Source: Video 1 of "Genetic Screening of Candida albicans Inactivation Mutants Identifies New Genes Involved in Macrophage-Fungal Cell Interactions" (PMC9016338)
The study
The authors mix strains of the fungus Candida albicans from the GRACE library with cultured macrophages and film them to compare how the macrophages interact with each strain. In each GRACE strain one copy of a gene is deleted and the other is under a tetracycline-regulated promoter, switched off here by growth in doxycycline before the assay.

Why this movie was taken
It is a representative example from the initial screen, showing one mutant strain (gene not named) with RAW 264.7 mouse macrophages. Fungal cells were stained before mixing with Calcofluor White, a cell wall dye, shown in blue (DAPI channel). Macrophages are unstained and seen in transmitted light (grey). The stated mixing ratio is 1 fungal cell to 4 macrophages. Single wide-field view, 40X objective, 37°C and 5% CO2. Screen images were taken every 5 min for 4 h; the file has 43 frames, with no clock or scale bar visible in the frames supplied, so its exact time span is unsure. A dark bar with fringes near the centre is not explained.

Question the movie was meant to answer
What happens to the shape and growth of the fungal cells, and do macrophages contact or take them up, and if so when?

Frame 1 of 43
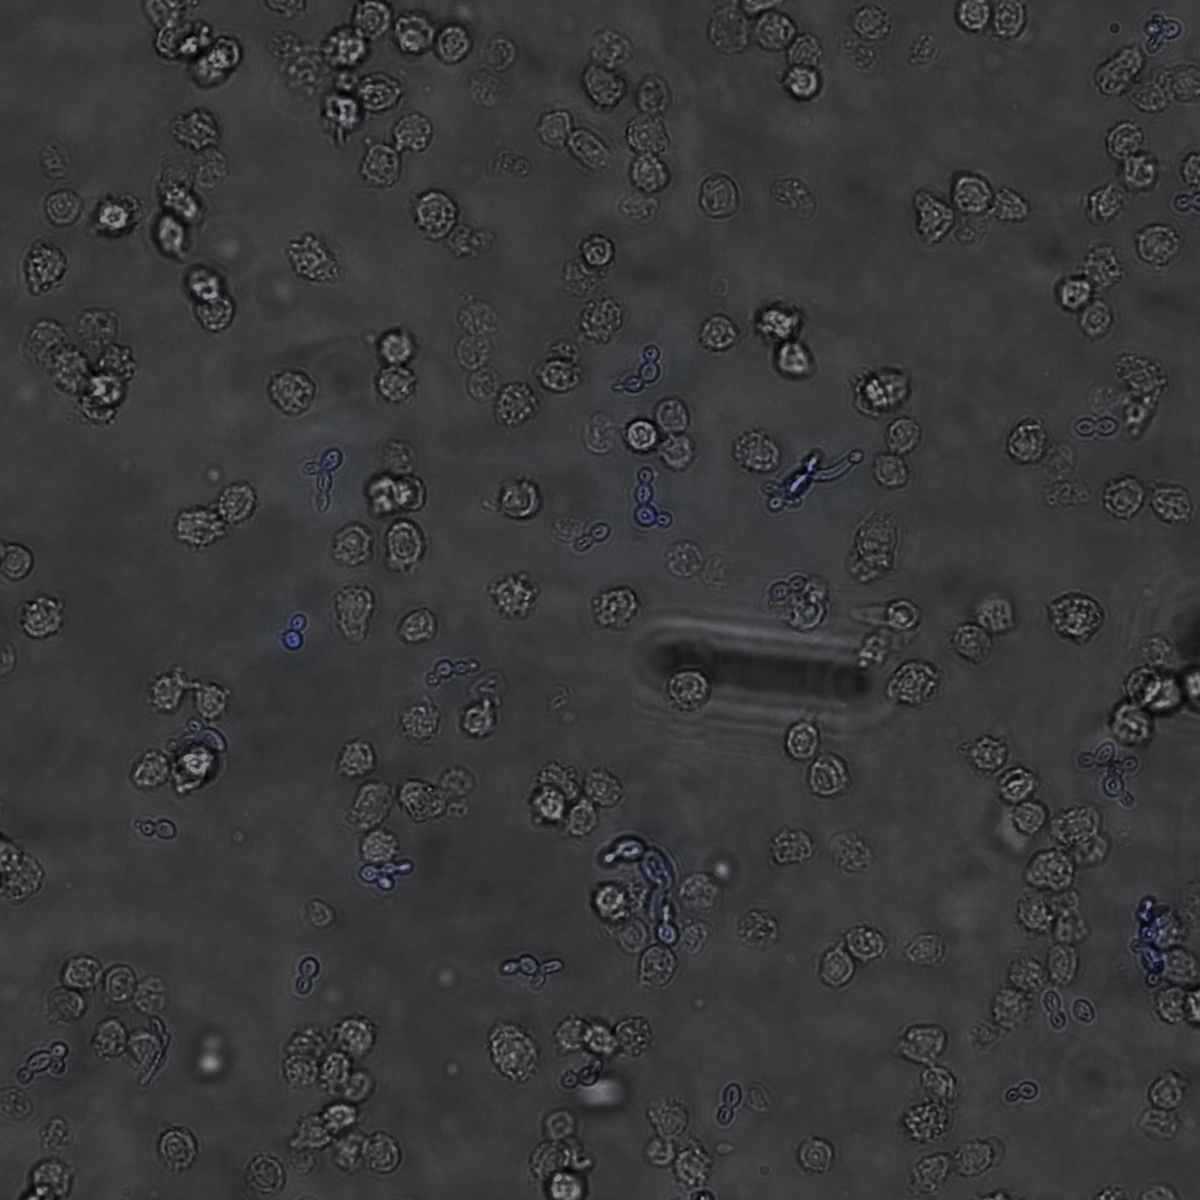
Two cell types meet here: RAW 264.7 mouse macrophages and a *Candida albicans* mutant depleted of one gene product. In other work, macrophages recognise wall mannans and β-glucans through receptors such as Dectin-1, then wrap actin-driven membrane around the fungus and enclose it in a phagosome. *Candida* can counter this by switching from yeast to hyphae, which 37°C, CO2 and serum favour, making it harder to engulf and able to stretch or pierce the phagocyte. The screen asks whether losing this gene alters either side. Calcofluor bound wall chitin before mixing, so wall made later should be dim or unlabelled, helping to separate old cells from new growth.

At the start, the fungus is mostly budding yeast: pairs, short chains and branched clusters whose daughters remain attached. A few groups contain elongated, constricted cells resembling pseudohyphae, so morphology is already mixed. The attached cells may reflect active budding or, possibly, incomplete separation in the mutant. The macrophages are mostly rounded and granular, some clumped and few spread, perhaps because they are still settling. Many fungi lie free, but several touch macrophages, including a small cluster against the cell above the dark bar. Wide-field overlap cannot show whether any are already inside.

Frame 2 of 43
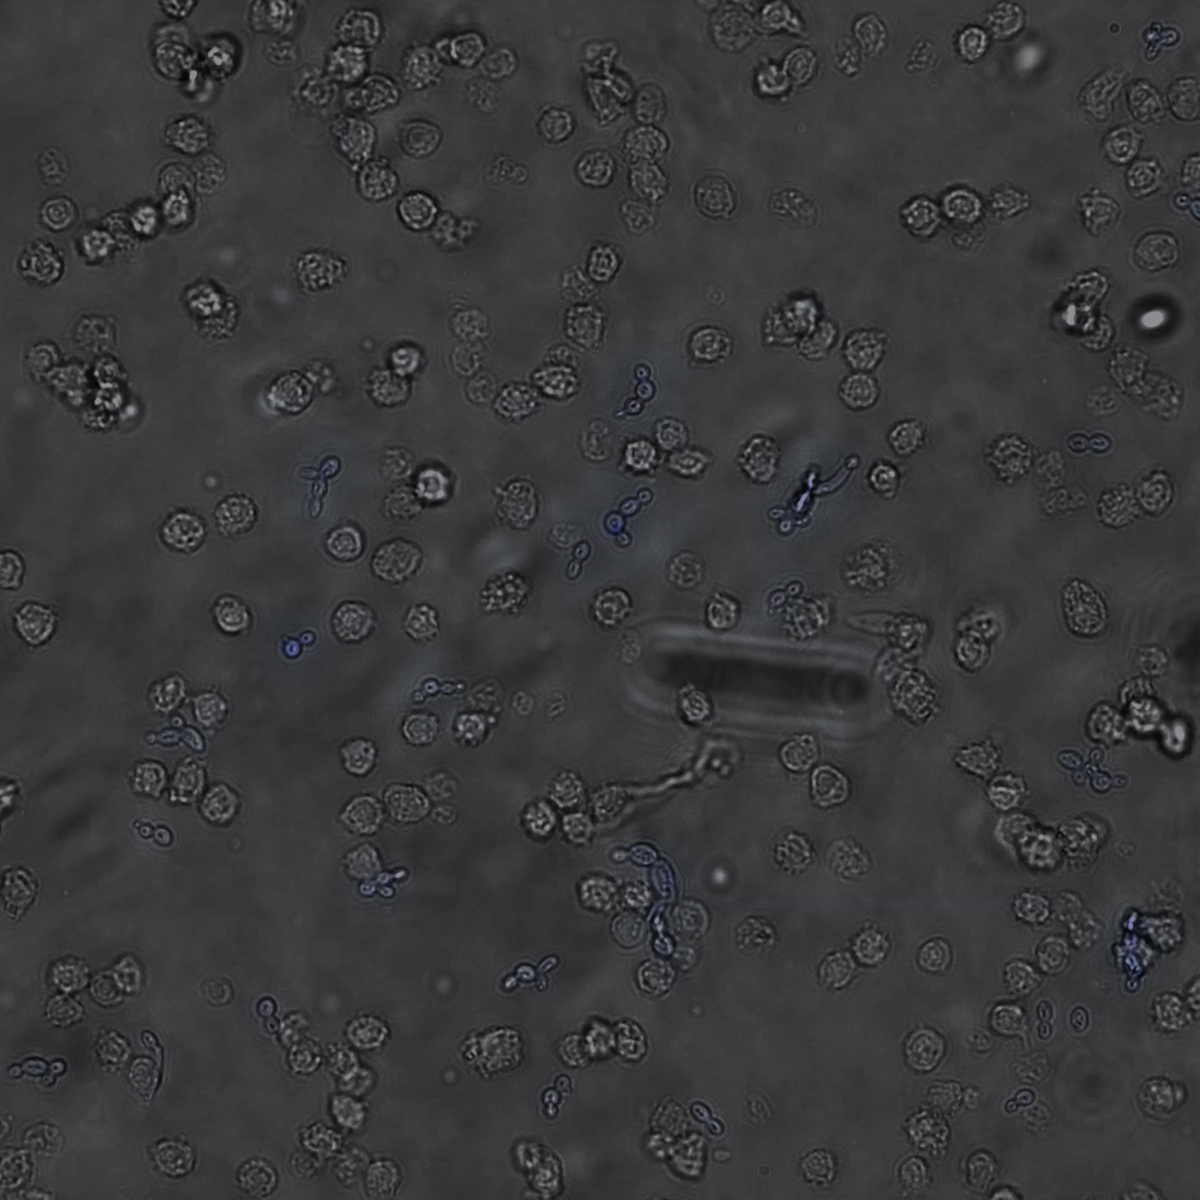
The fungi are still being jostled rather than visibly growing, and the macrophages are not yet firmly anchored. Several fungal groups turn with their cell number and outlines nearly unchanged. The branched four-cell group above the bar pivots as one unit, so its cells are physically joined, either by unfinished septation or by ordinary budding. No new dim, unlabelled extension is clear, so hyphal growth has not visibly begun.

Many macrophages shift and regroup while staying round, which fits loose, settling cells carried by fluid better than directed crawling. Contact is correspondingly provisional: the fungus that overlapped a bright macrophage at lower left now lies clear of the cells below it, so that overlap was not stable uptake. The cluster above the bar still protrudes from its macrophage's edge, without clear engulfment. A long, irregular, unstained strand now reaches from a macrophage group below the bar. It may be a stretched macrophage process or drifting cell material; lacking Calcofluor, it cannot be assigned to the fungus.

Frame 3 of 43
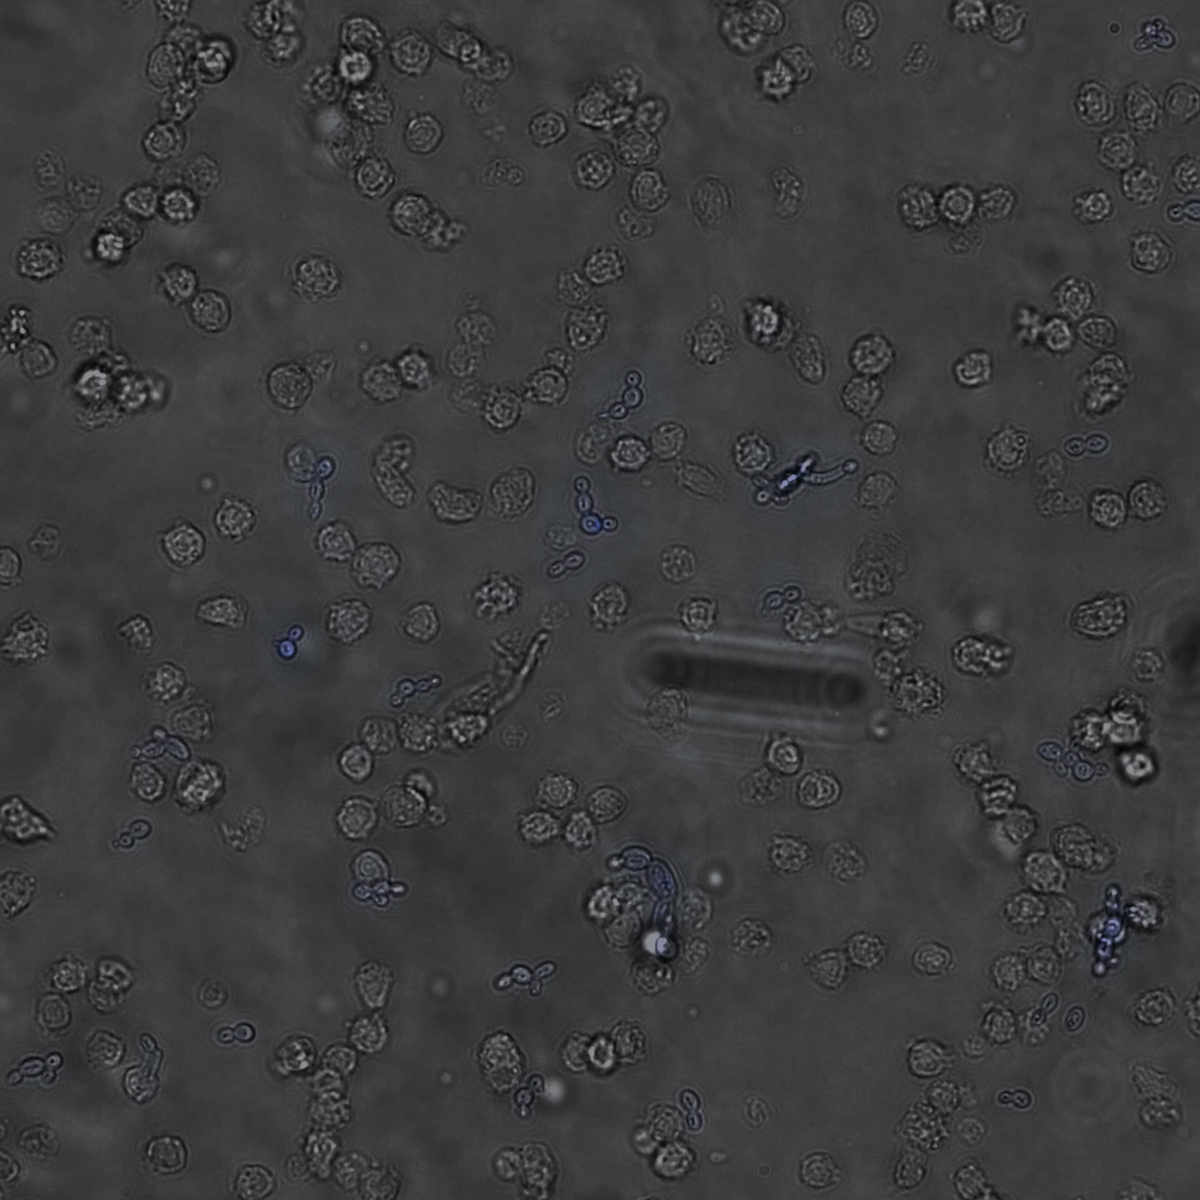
The macrophages are still settling, but some are beginning to change shape, probably as adhesion and actin-driven protrusion start to flatten them onto the substrate. A few are now oval, bent or angular, including one at the left edge, although most remain round and shifting. The unstained strand no longer lies below the bar. A similar one now trails from a macrophage group farther left; if it is the same strand, it moves with loosely attached cells, which argues against an anchored process.

Contacts with *Candida* are still forming and breaking. A fungal pair beside the lower-left macrophage chain now lies free, while the elongated group above it touches neighbouring macrophages. The cluster above the bar remains outside its macrophage's edge, so prolonged proximity has not visibly become uptake. A bright body now covers one end of the long lower-centre chain, but this could be an overlying rounded cell. Fungal groups turn without a clear new bud or hypha, so growth is still not detectable.

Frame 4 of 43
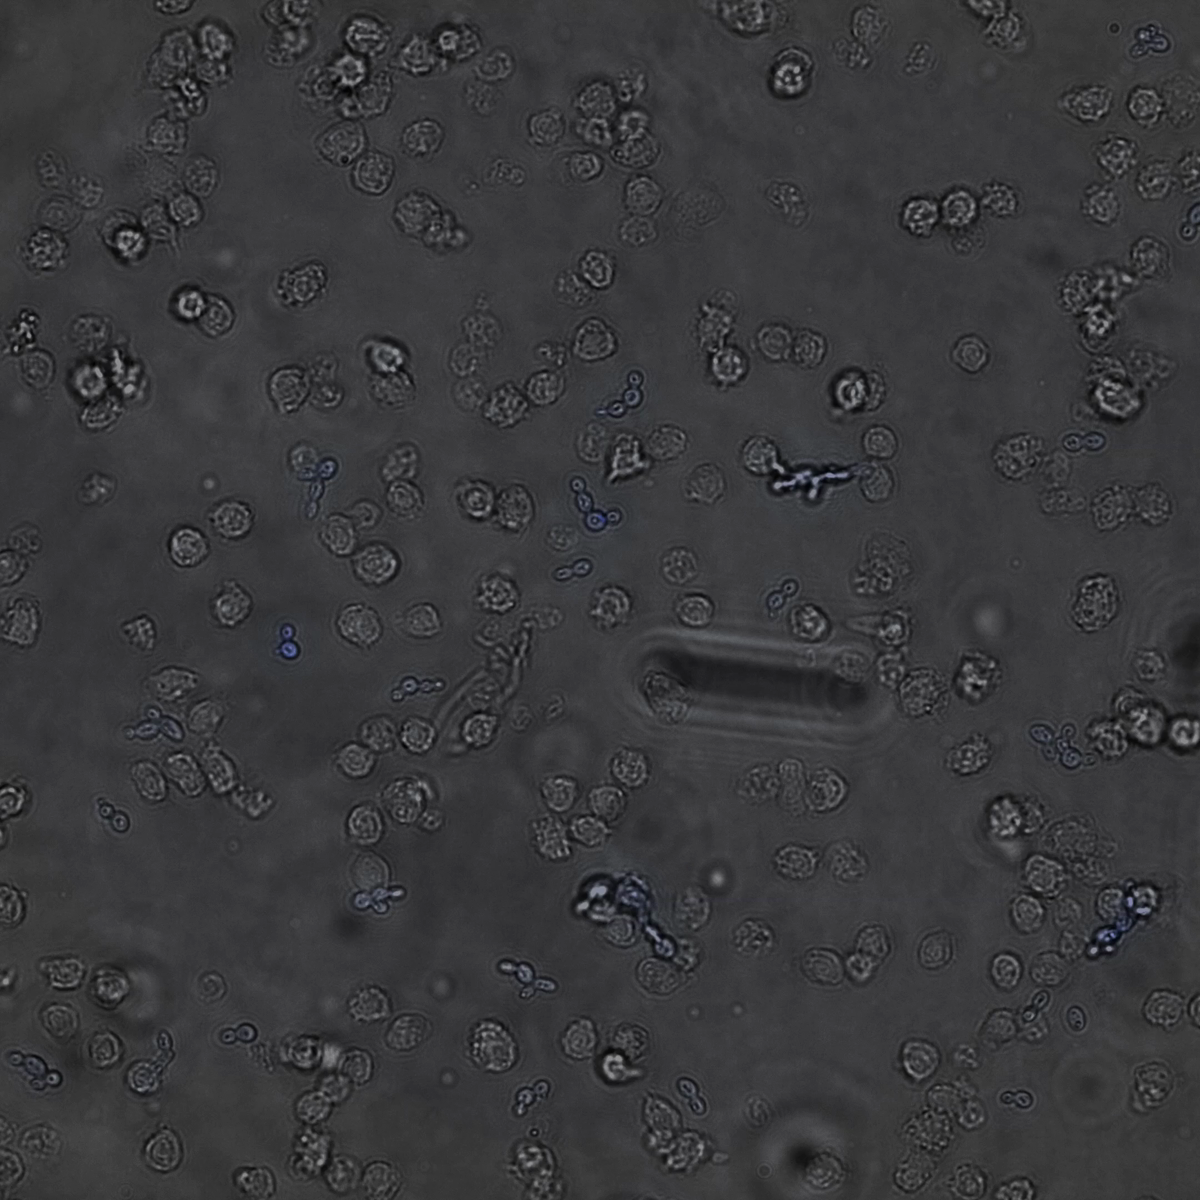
The macrophages are beginning to hold some fungal contacts, though none has clearly become uptake. At lower left, one macrophage still touches the same branched *Candida* cluster and now looks broader and smoother, probably because it is flattening; the whole cluster stays visible at its edge. The group above the bar has turned, with a narrow gap now separating it from a rounder macrophage, so that long association was probably only proximity.

The bright body has left the lower end of the long lower-centre chain, exposing the fungal cell there and supporting overlap rather than engulfment. Bright, irregular macrophages now crowd the chain's other end; they may be gripping it or merely lying over it.

The unstained strand has kept its position while its neighbouring macrophages changed shape, which weakens my earlier suggestion that it drifts with loose cells. Most fungi turn or shift only slightly, without a convincing new bud or hypha.

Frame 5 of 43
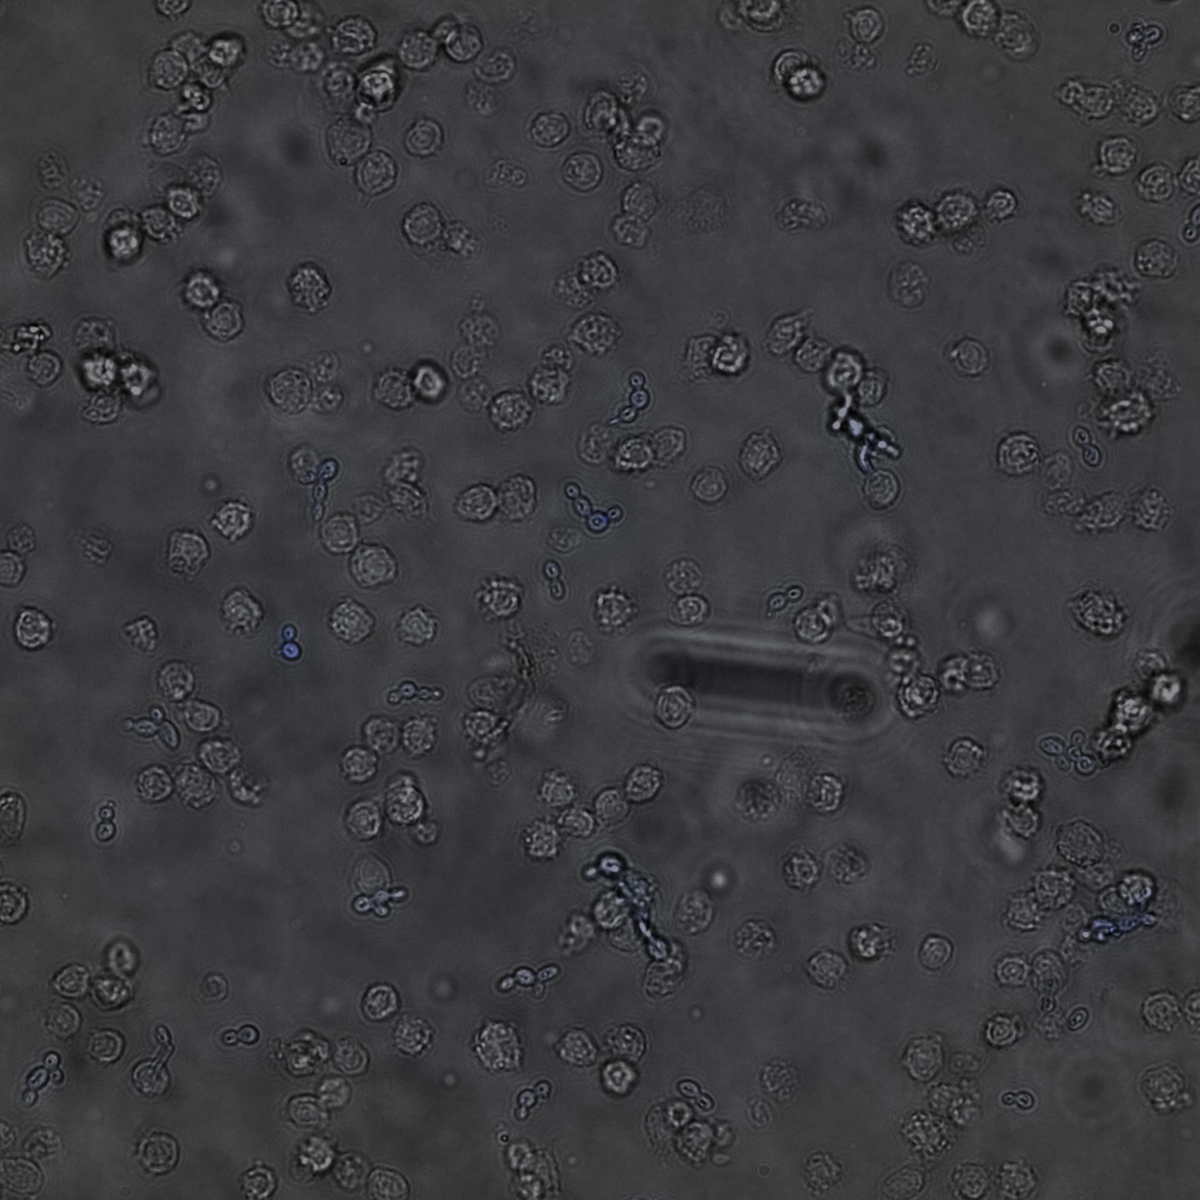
The macrophages and fungi are still making and losing contacts, and one large *Candida* cluster shows how partial that attachment is. The elongated, branched cluster above the bar's right side has swung from lying sideways to steeply upright, leaving the macrophage at its former outer end and reaching another. Its opposite end stays near the same lower macrophage, so adhesion there may act as a pivot while fluid turns the rest; no engulfment is visible.

A smaller target gives the first hint of uptake. Below the far-right chain, a free two-cell yeast now has its upper cell beneath the edge of a macrophage and its lower cell still outside, which fits an early phagocytic cup or simple overlap.

The bright macrophages have cleared the upper end of the long lower-centre chain, exposing a fungal cell, so they were probably lying over it rather than gripping it. By contrast, the branched cluster at lower left keeps its macrophage partner, making it a better candidate for true adhesion.

Several oval or angular macrophages are round again, so the flattening I inferred earlier is not yet sustained spreading. Free fungi turn without clear new buds or hyphae.

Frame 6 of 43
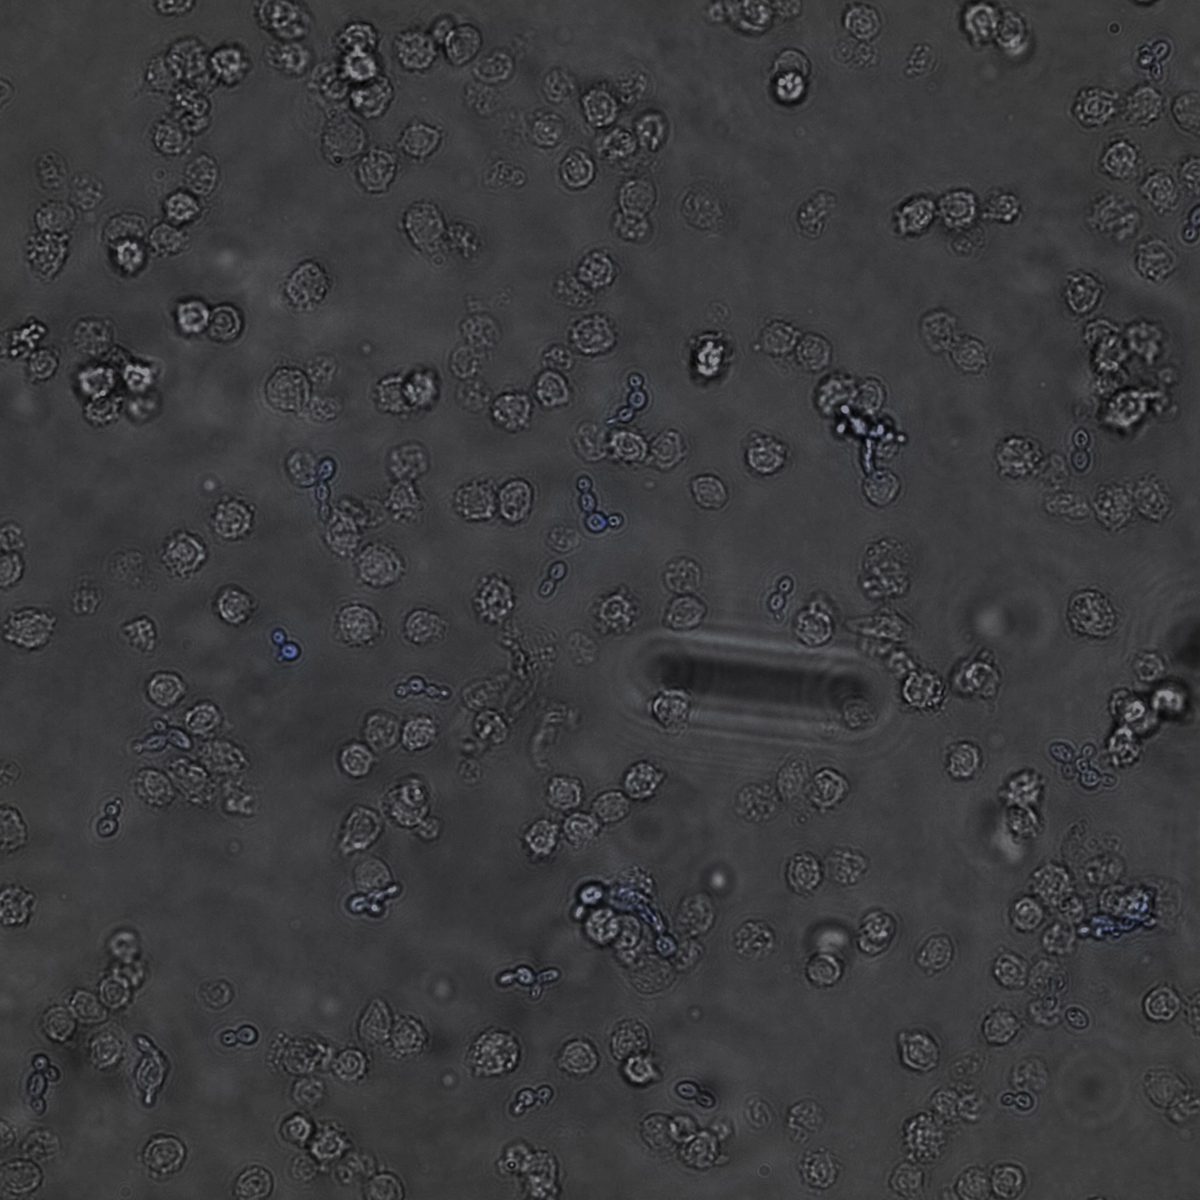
A macrophage near the lower-left corner is now wrapping part of a *Candida* chain. In the last frame it was round, with a short chain projecting from its edge. Now it is drawn into a spindle along the middle of the chain, with stained fungus running through its outline and a fungal tip still protruding at each end. Actin-driven membrane has probably advanced along the chain, leaving the phagocyte stretched over prey longer than itself. Flattening over the fungus could look similar, and with both ends outside no phagosome can have closed around the whole chain.

Other macrophages are also engaging. The macrophage covering the upper cell of the two-cell yeast below the far-right chain keeps its hold, while a second cell presses on the lower end. The macrophage below the upright chain at mid-left has lengthened to meet its lower tip, while a second keeps its place at the upper end. At lower centre, the long chain lies more compactly among closely packed macrophages, which may be pulling on it or simply overlapping it.

Several other macrophages are now pointed or angular, suggesting that adhesion and spreading are resuming. Free fungi keep their budding form, with no clear hypha.

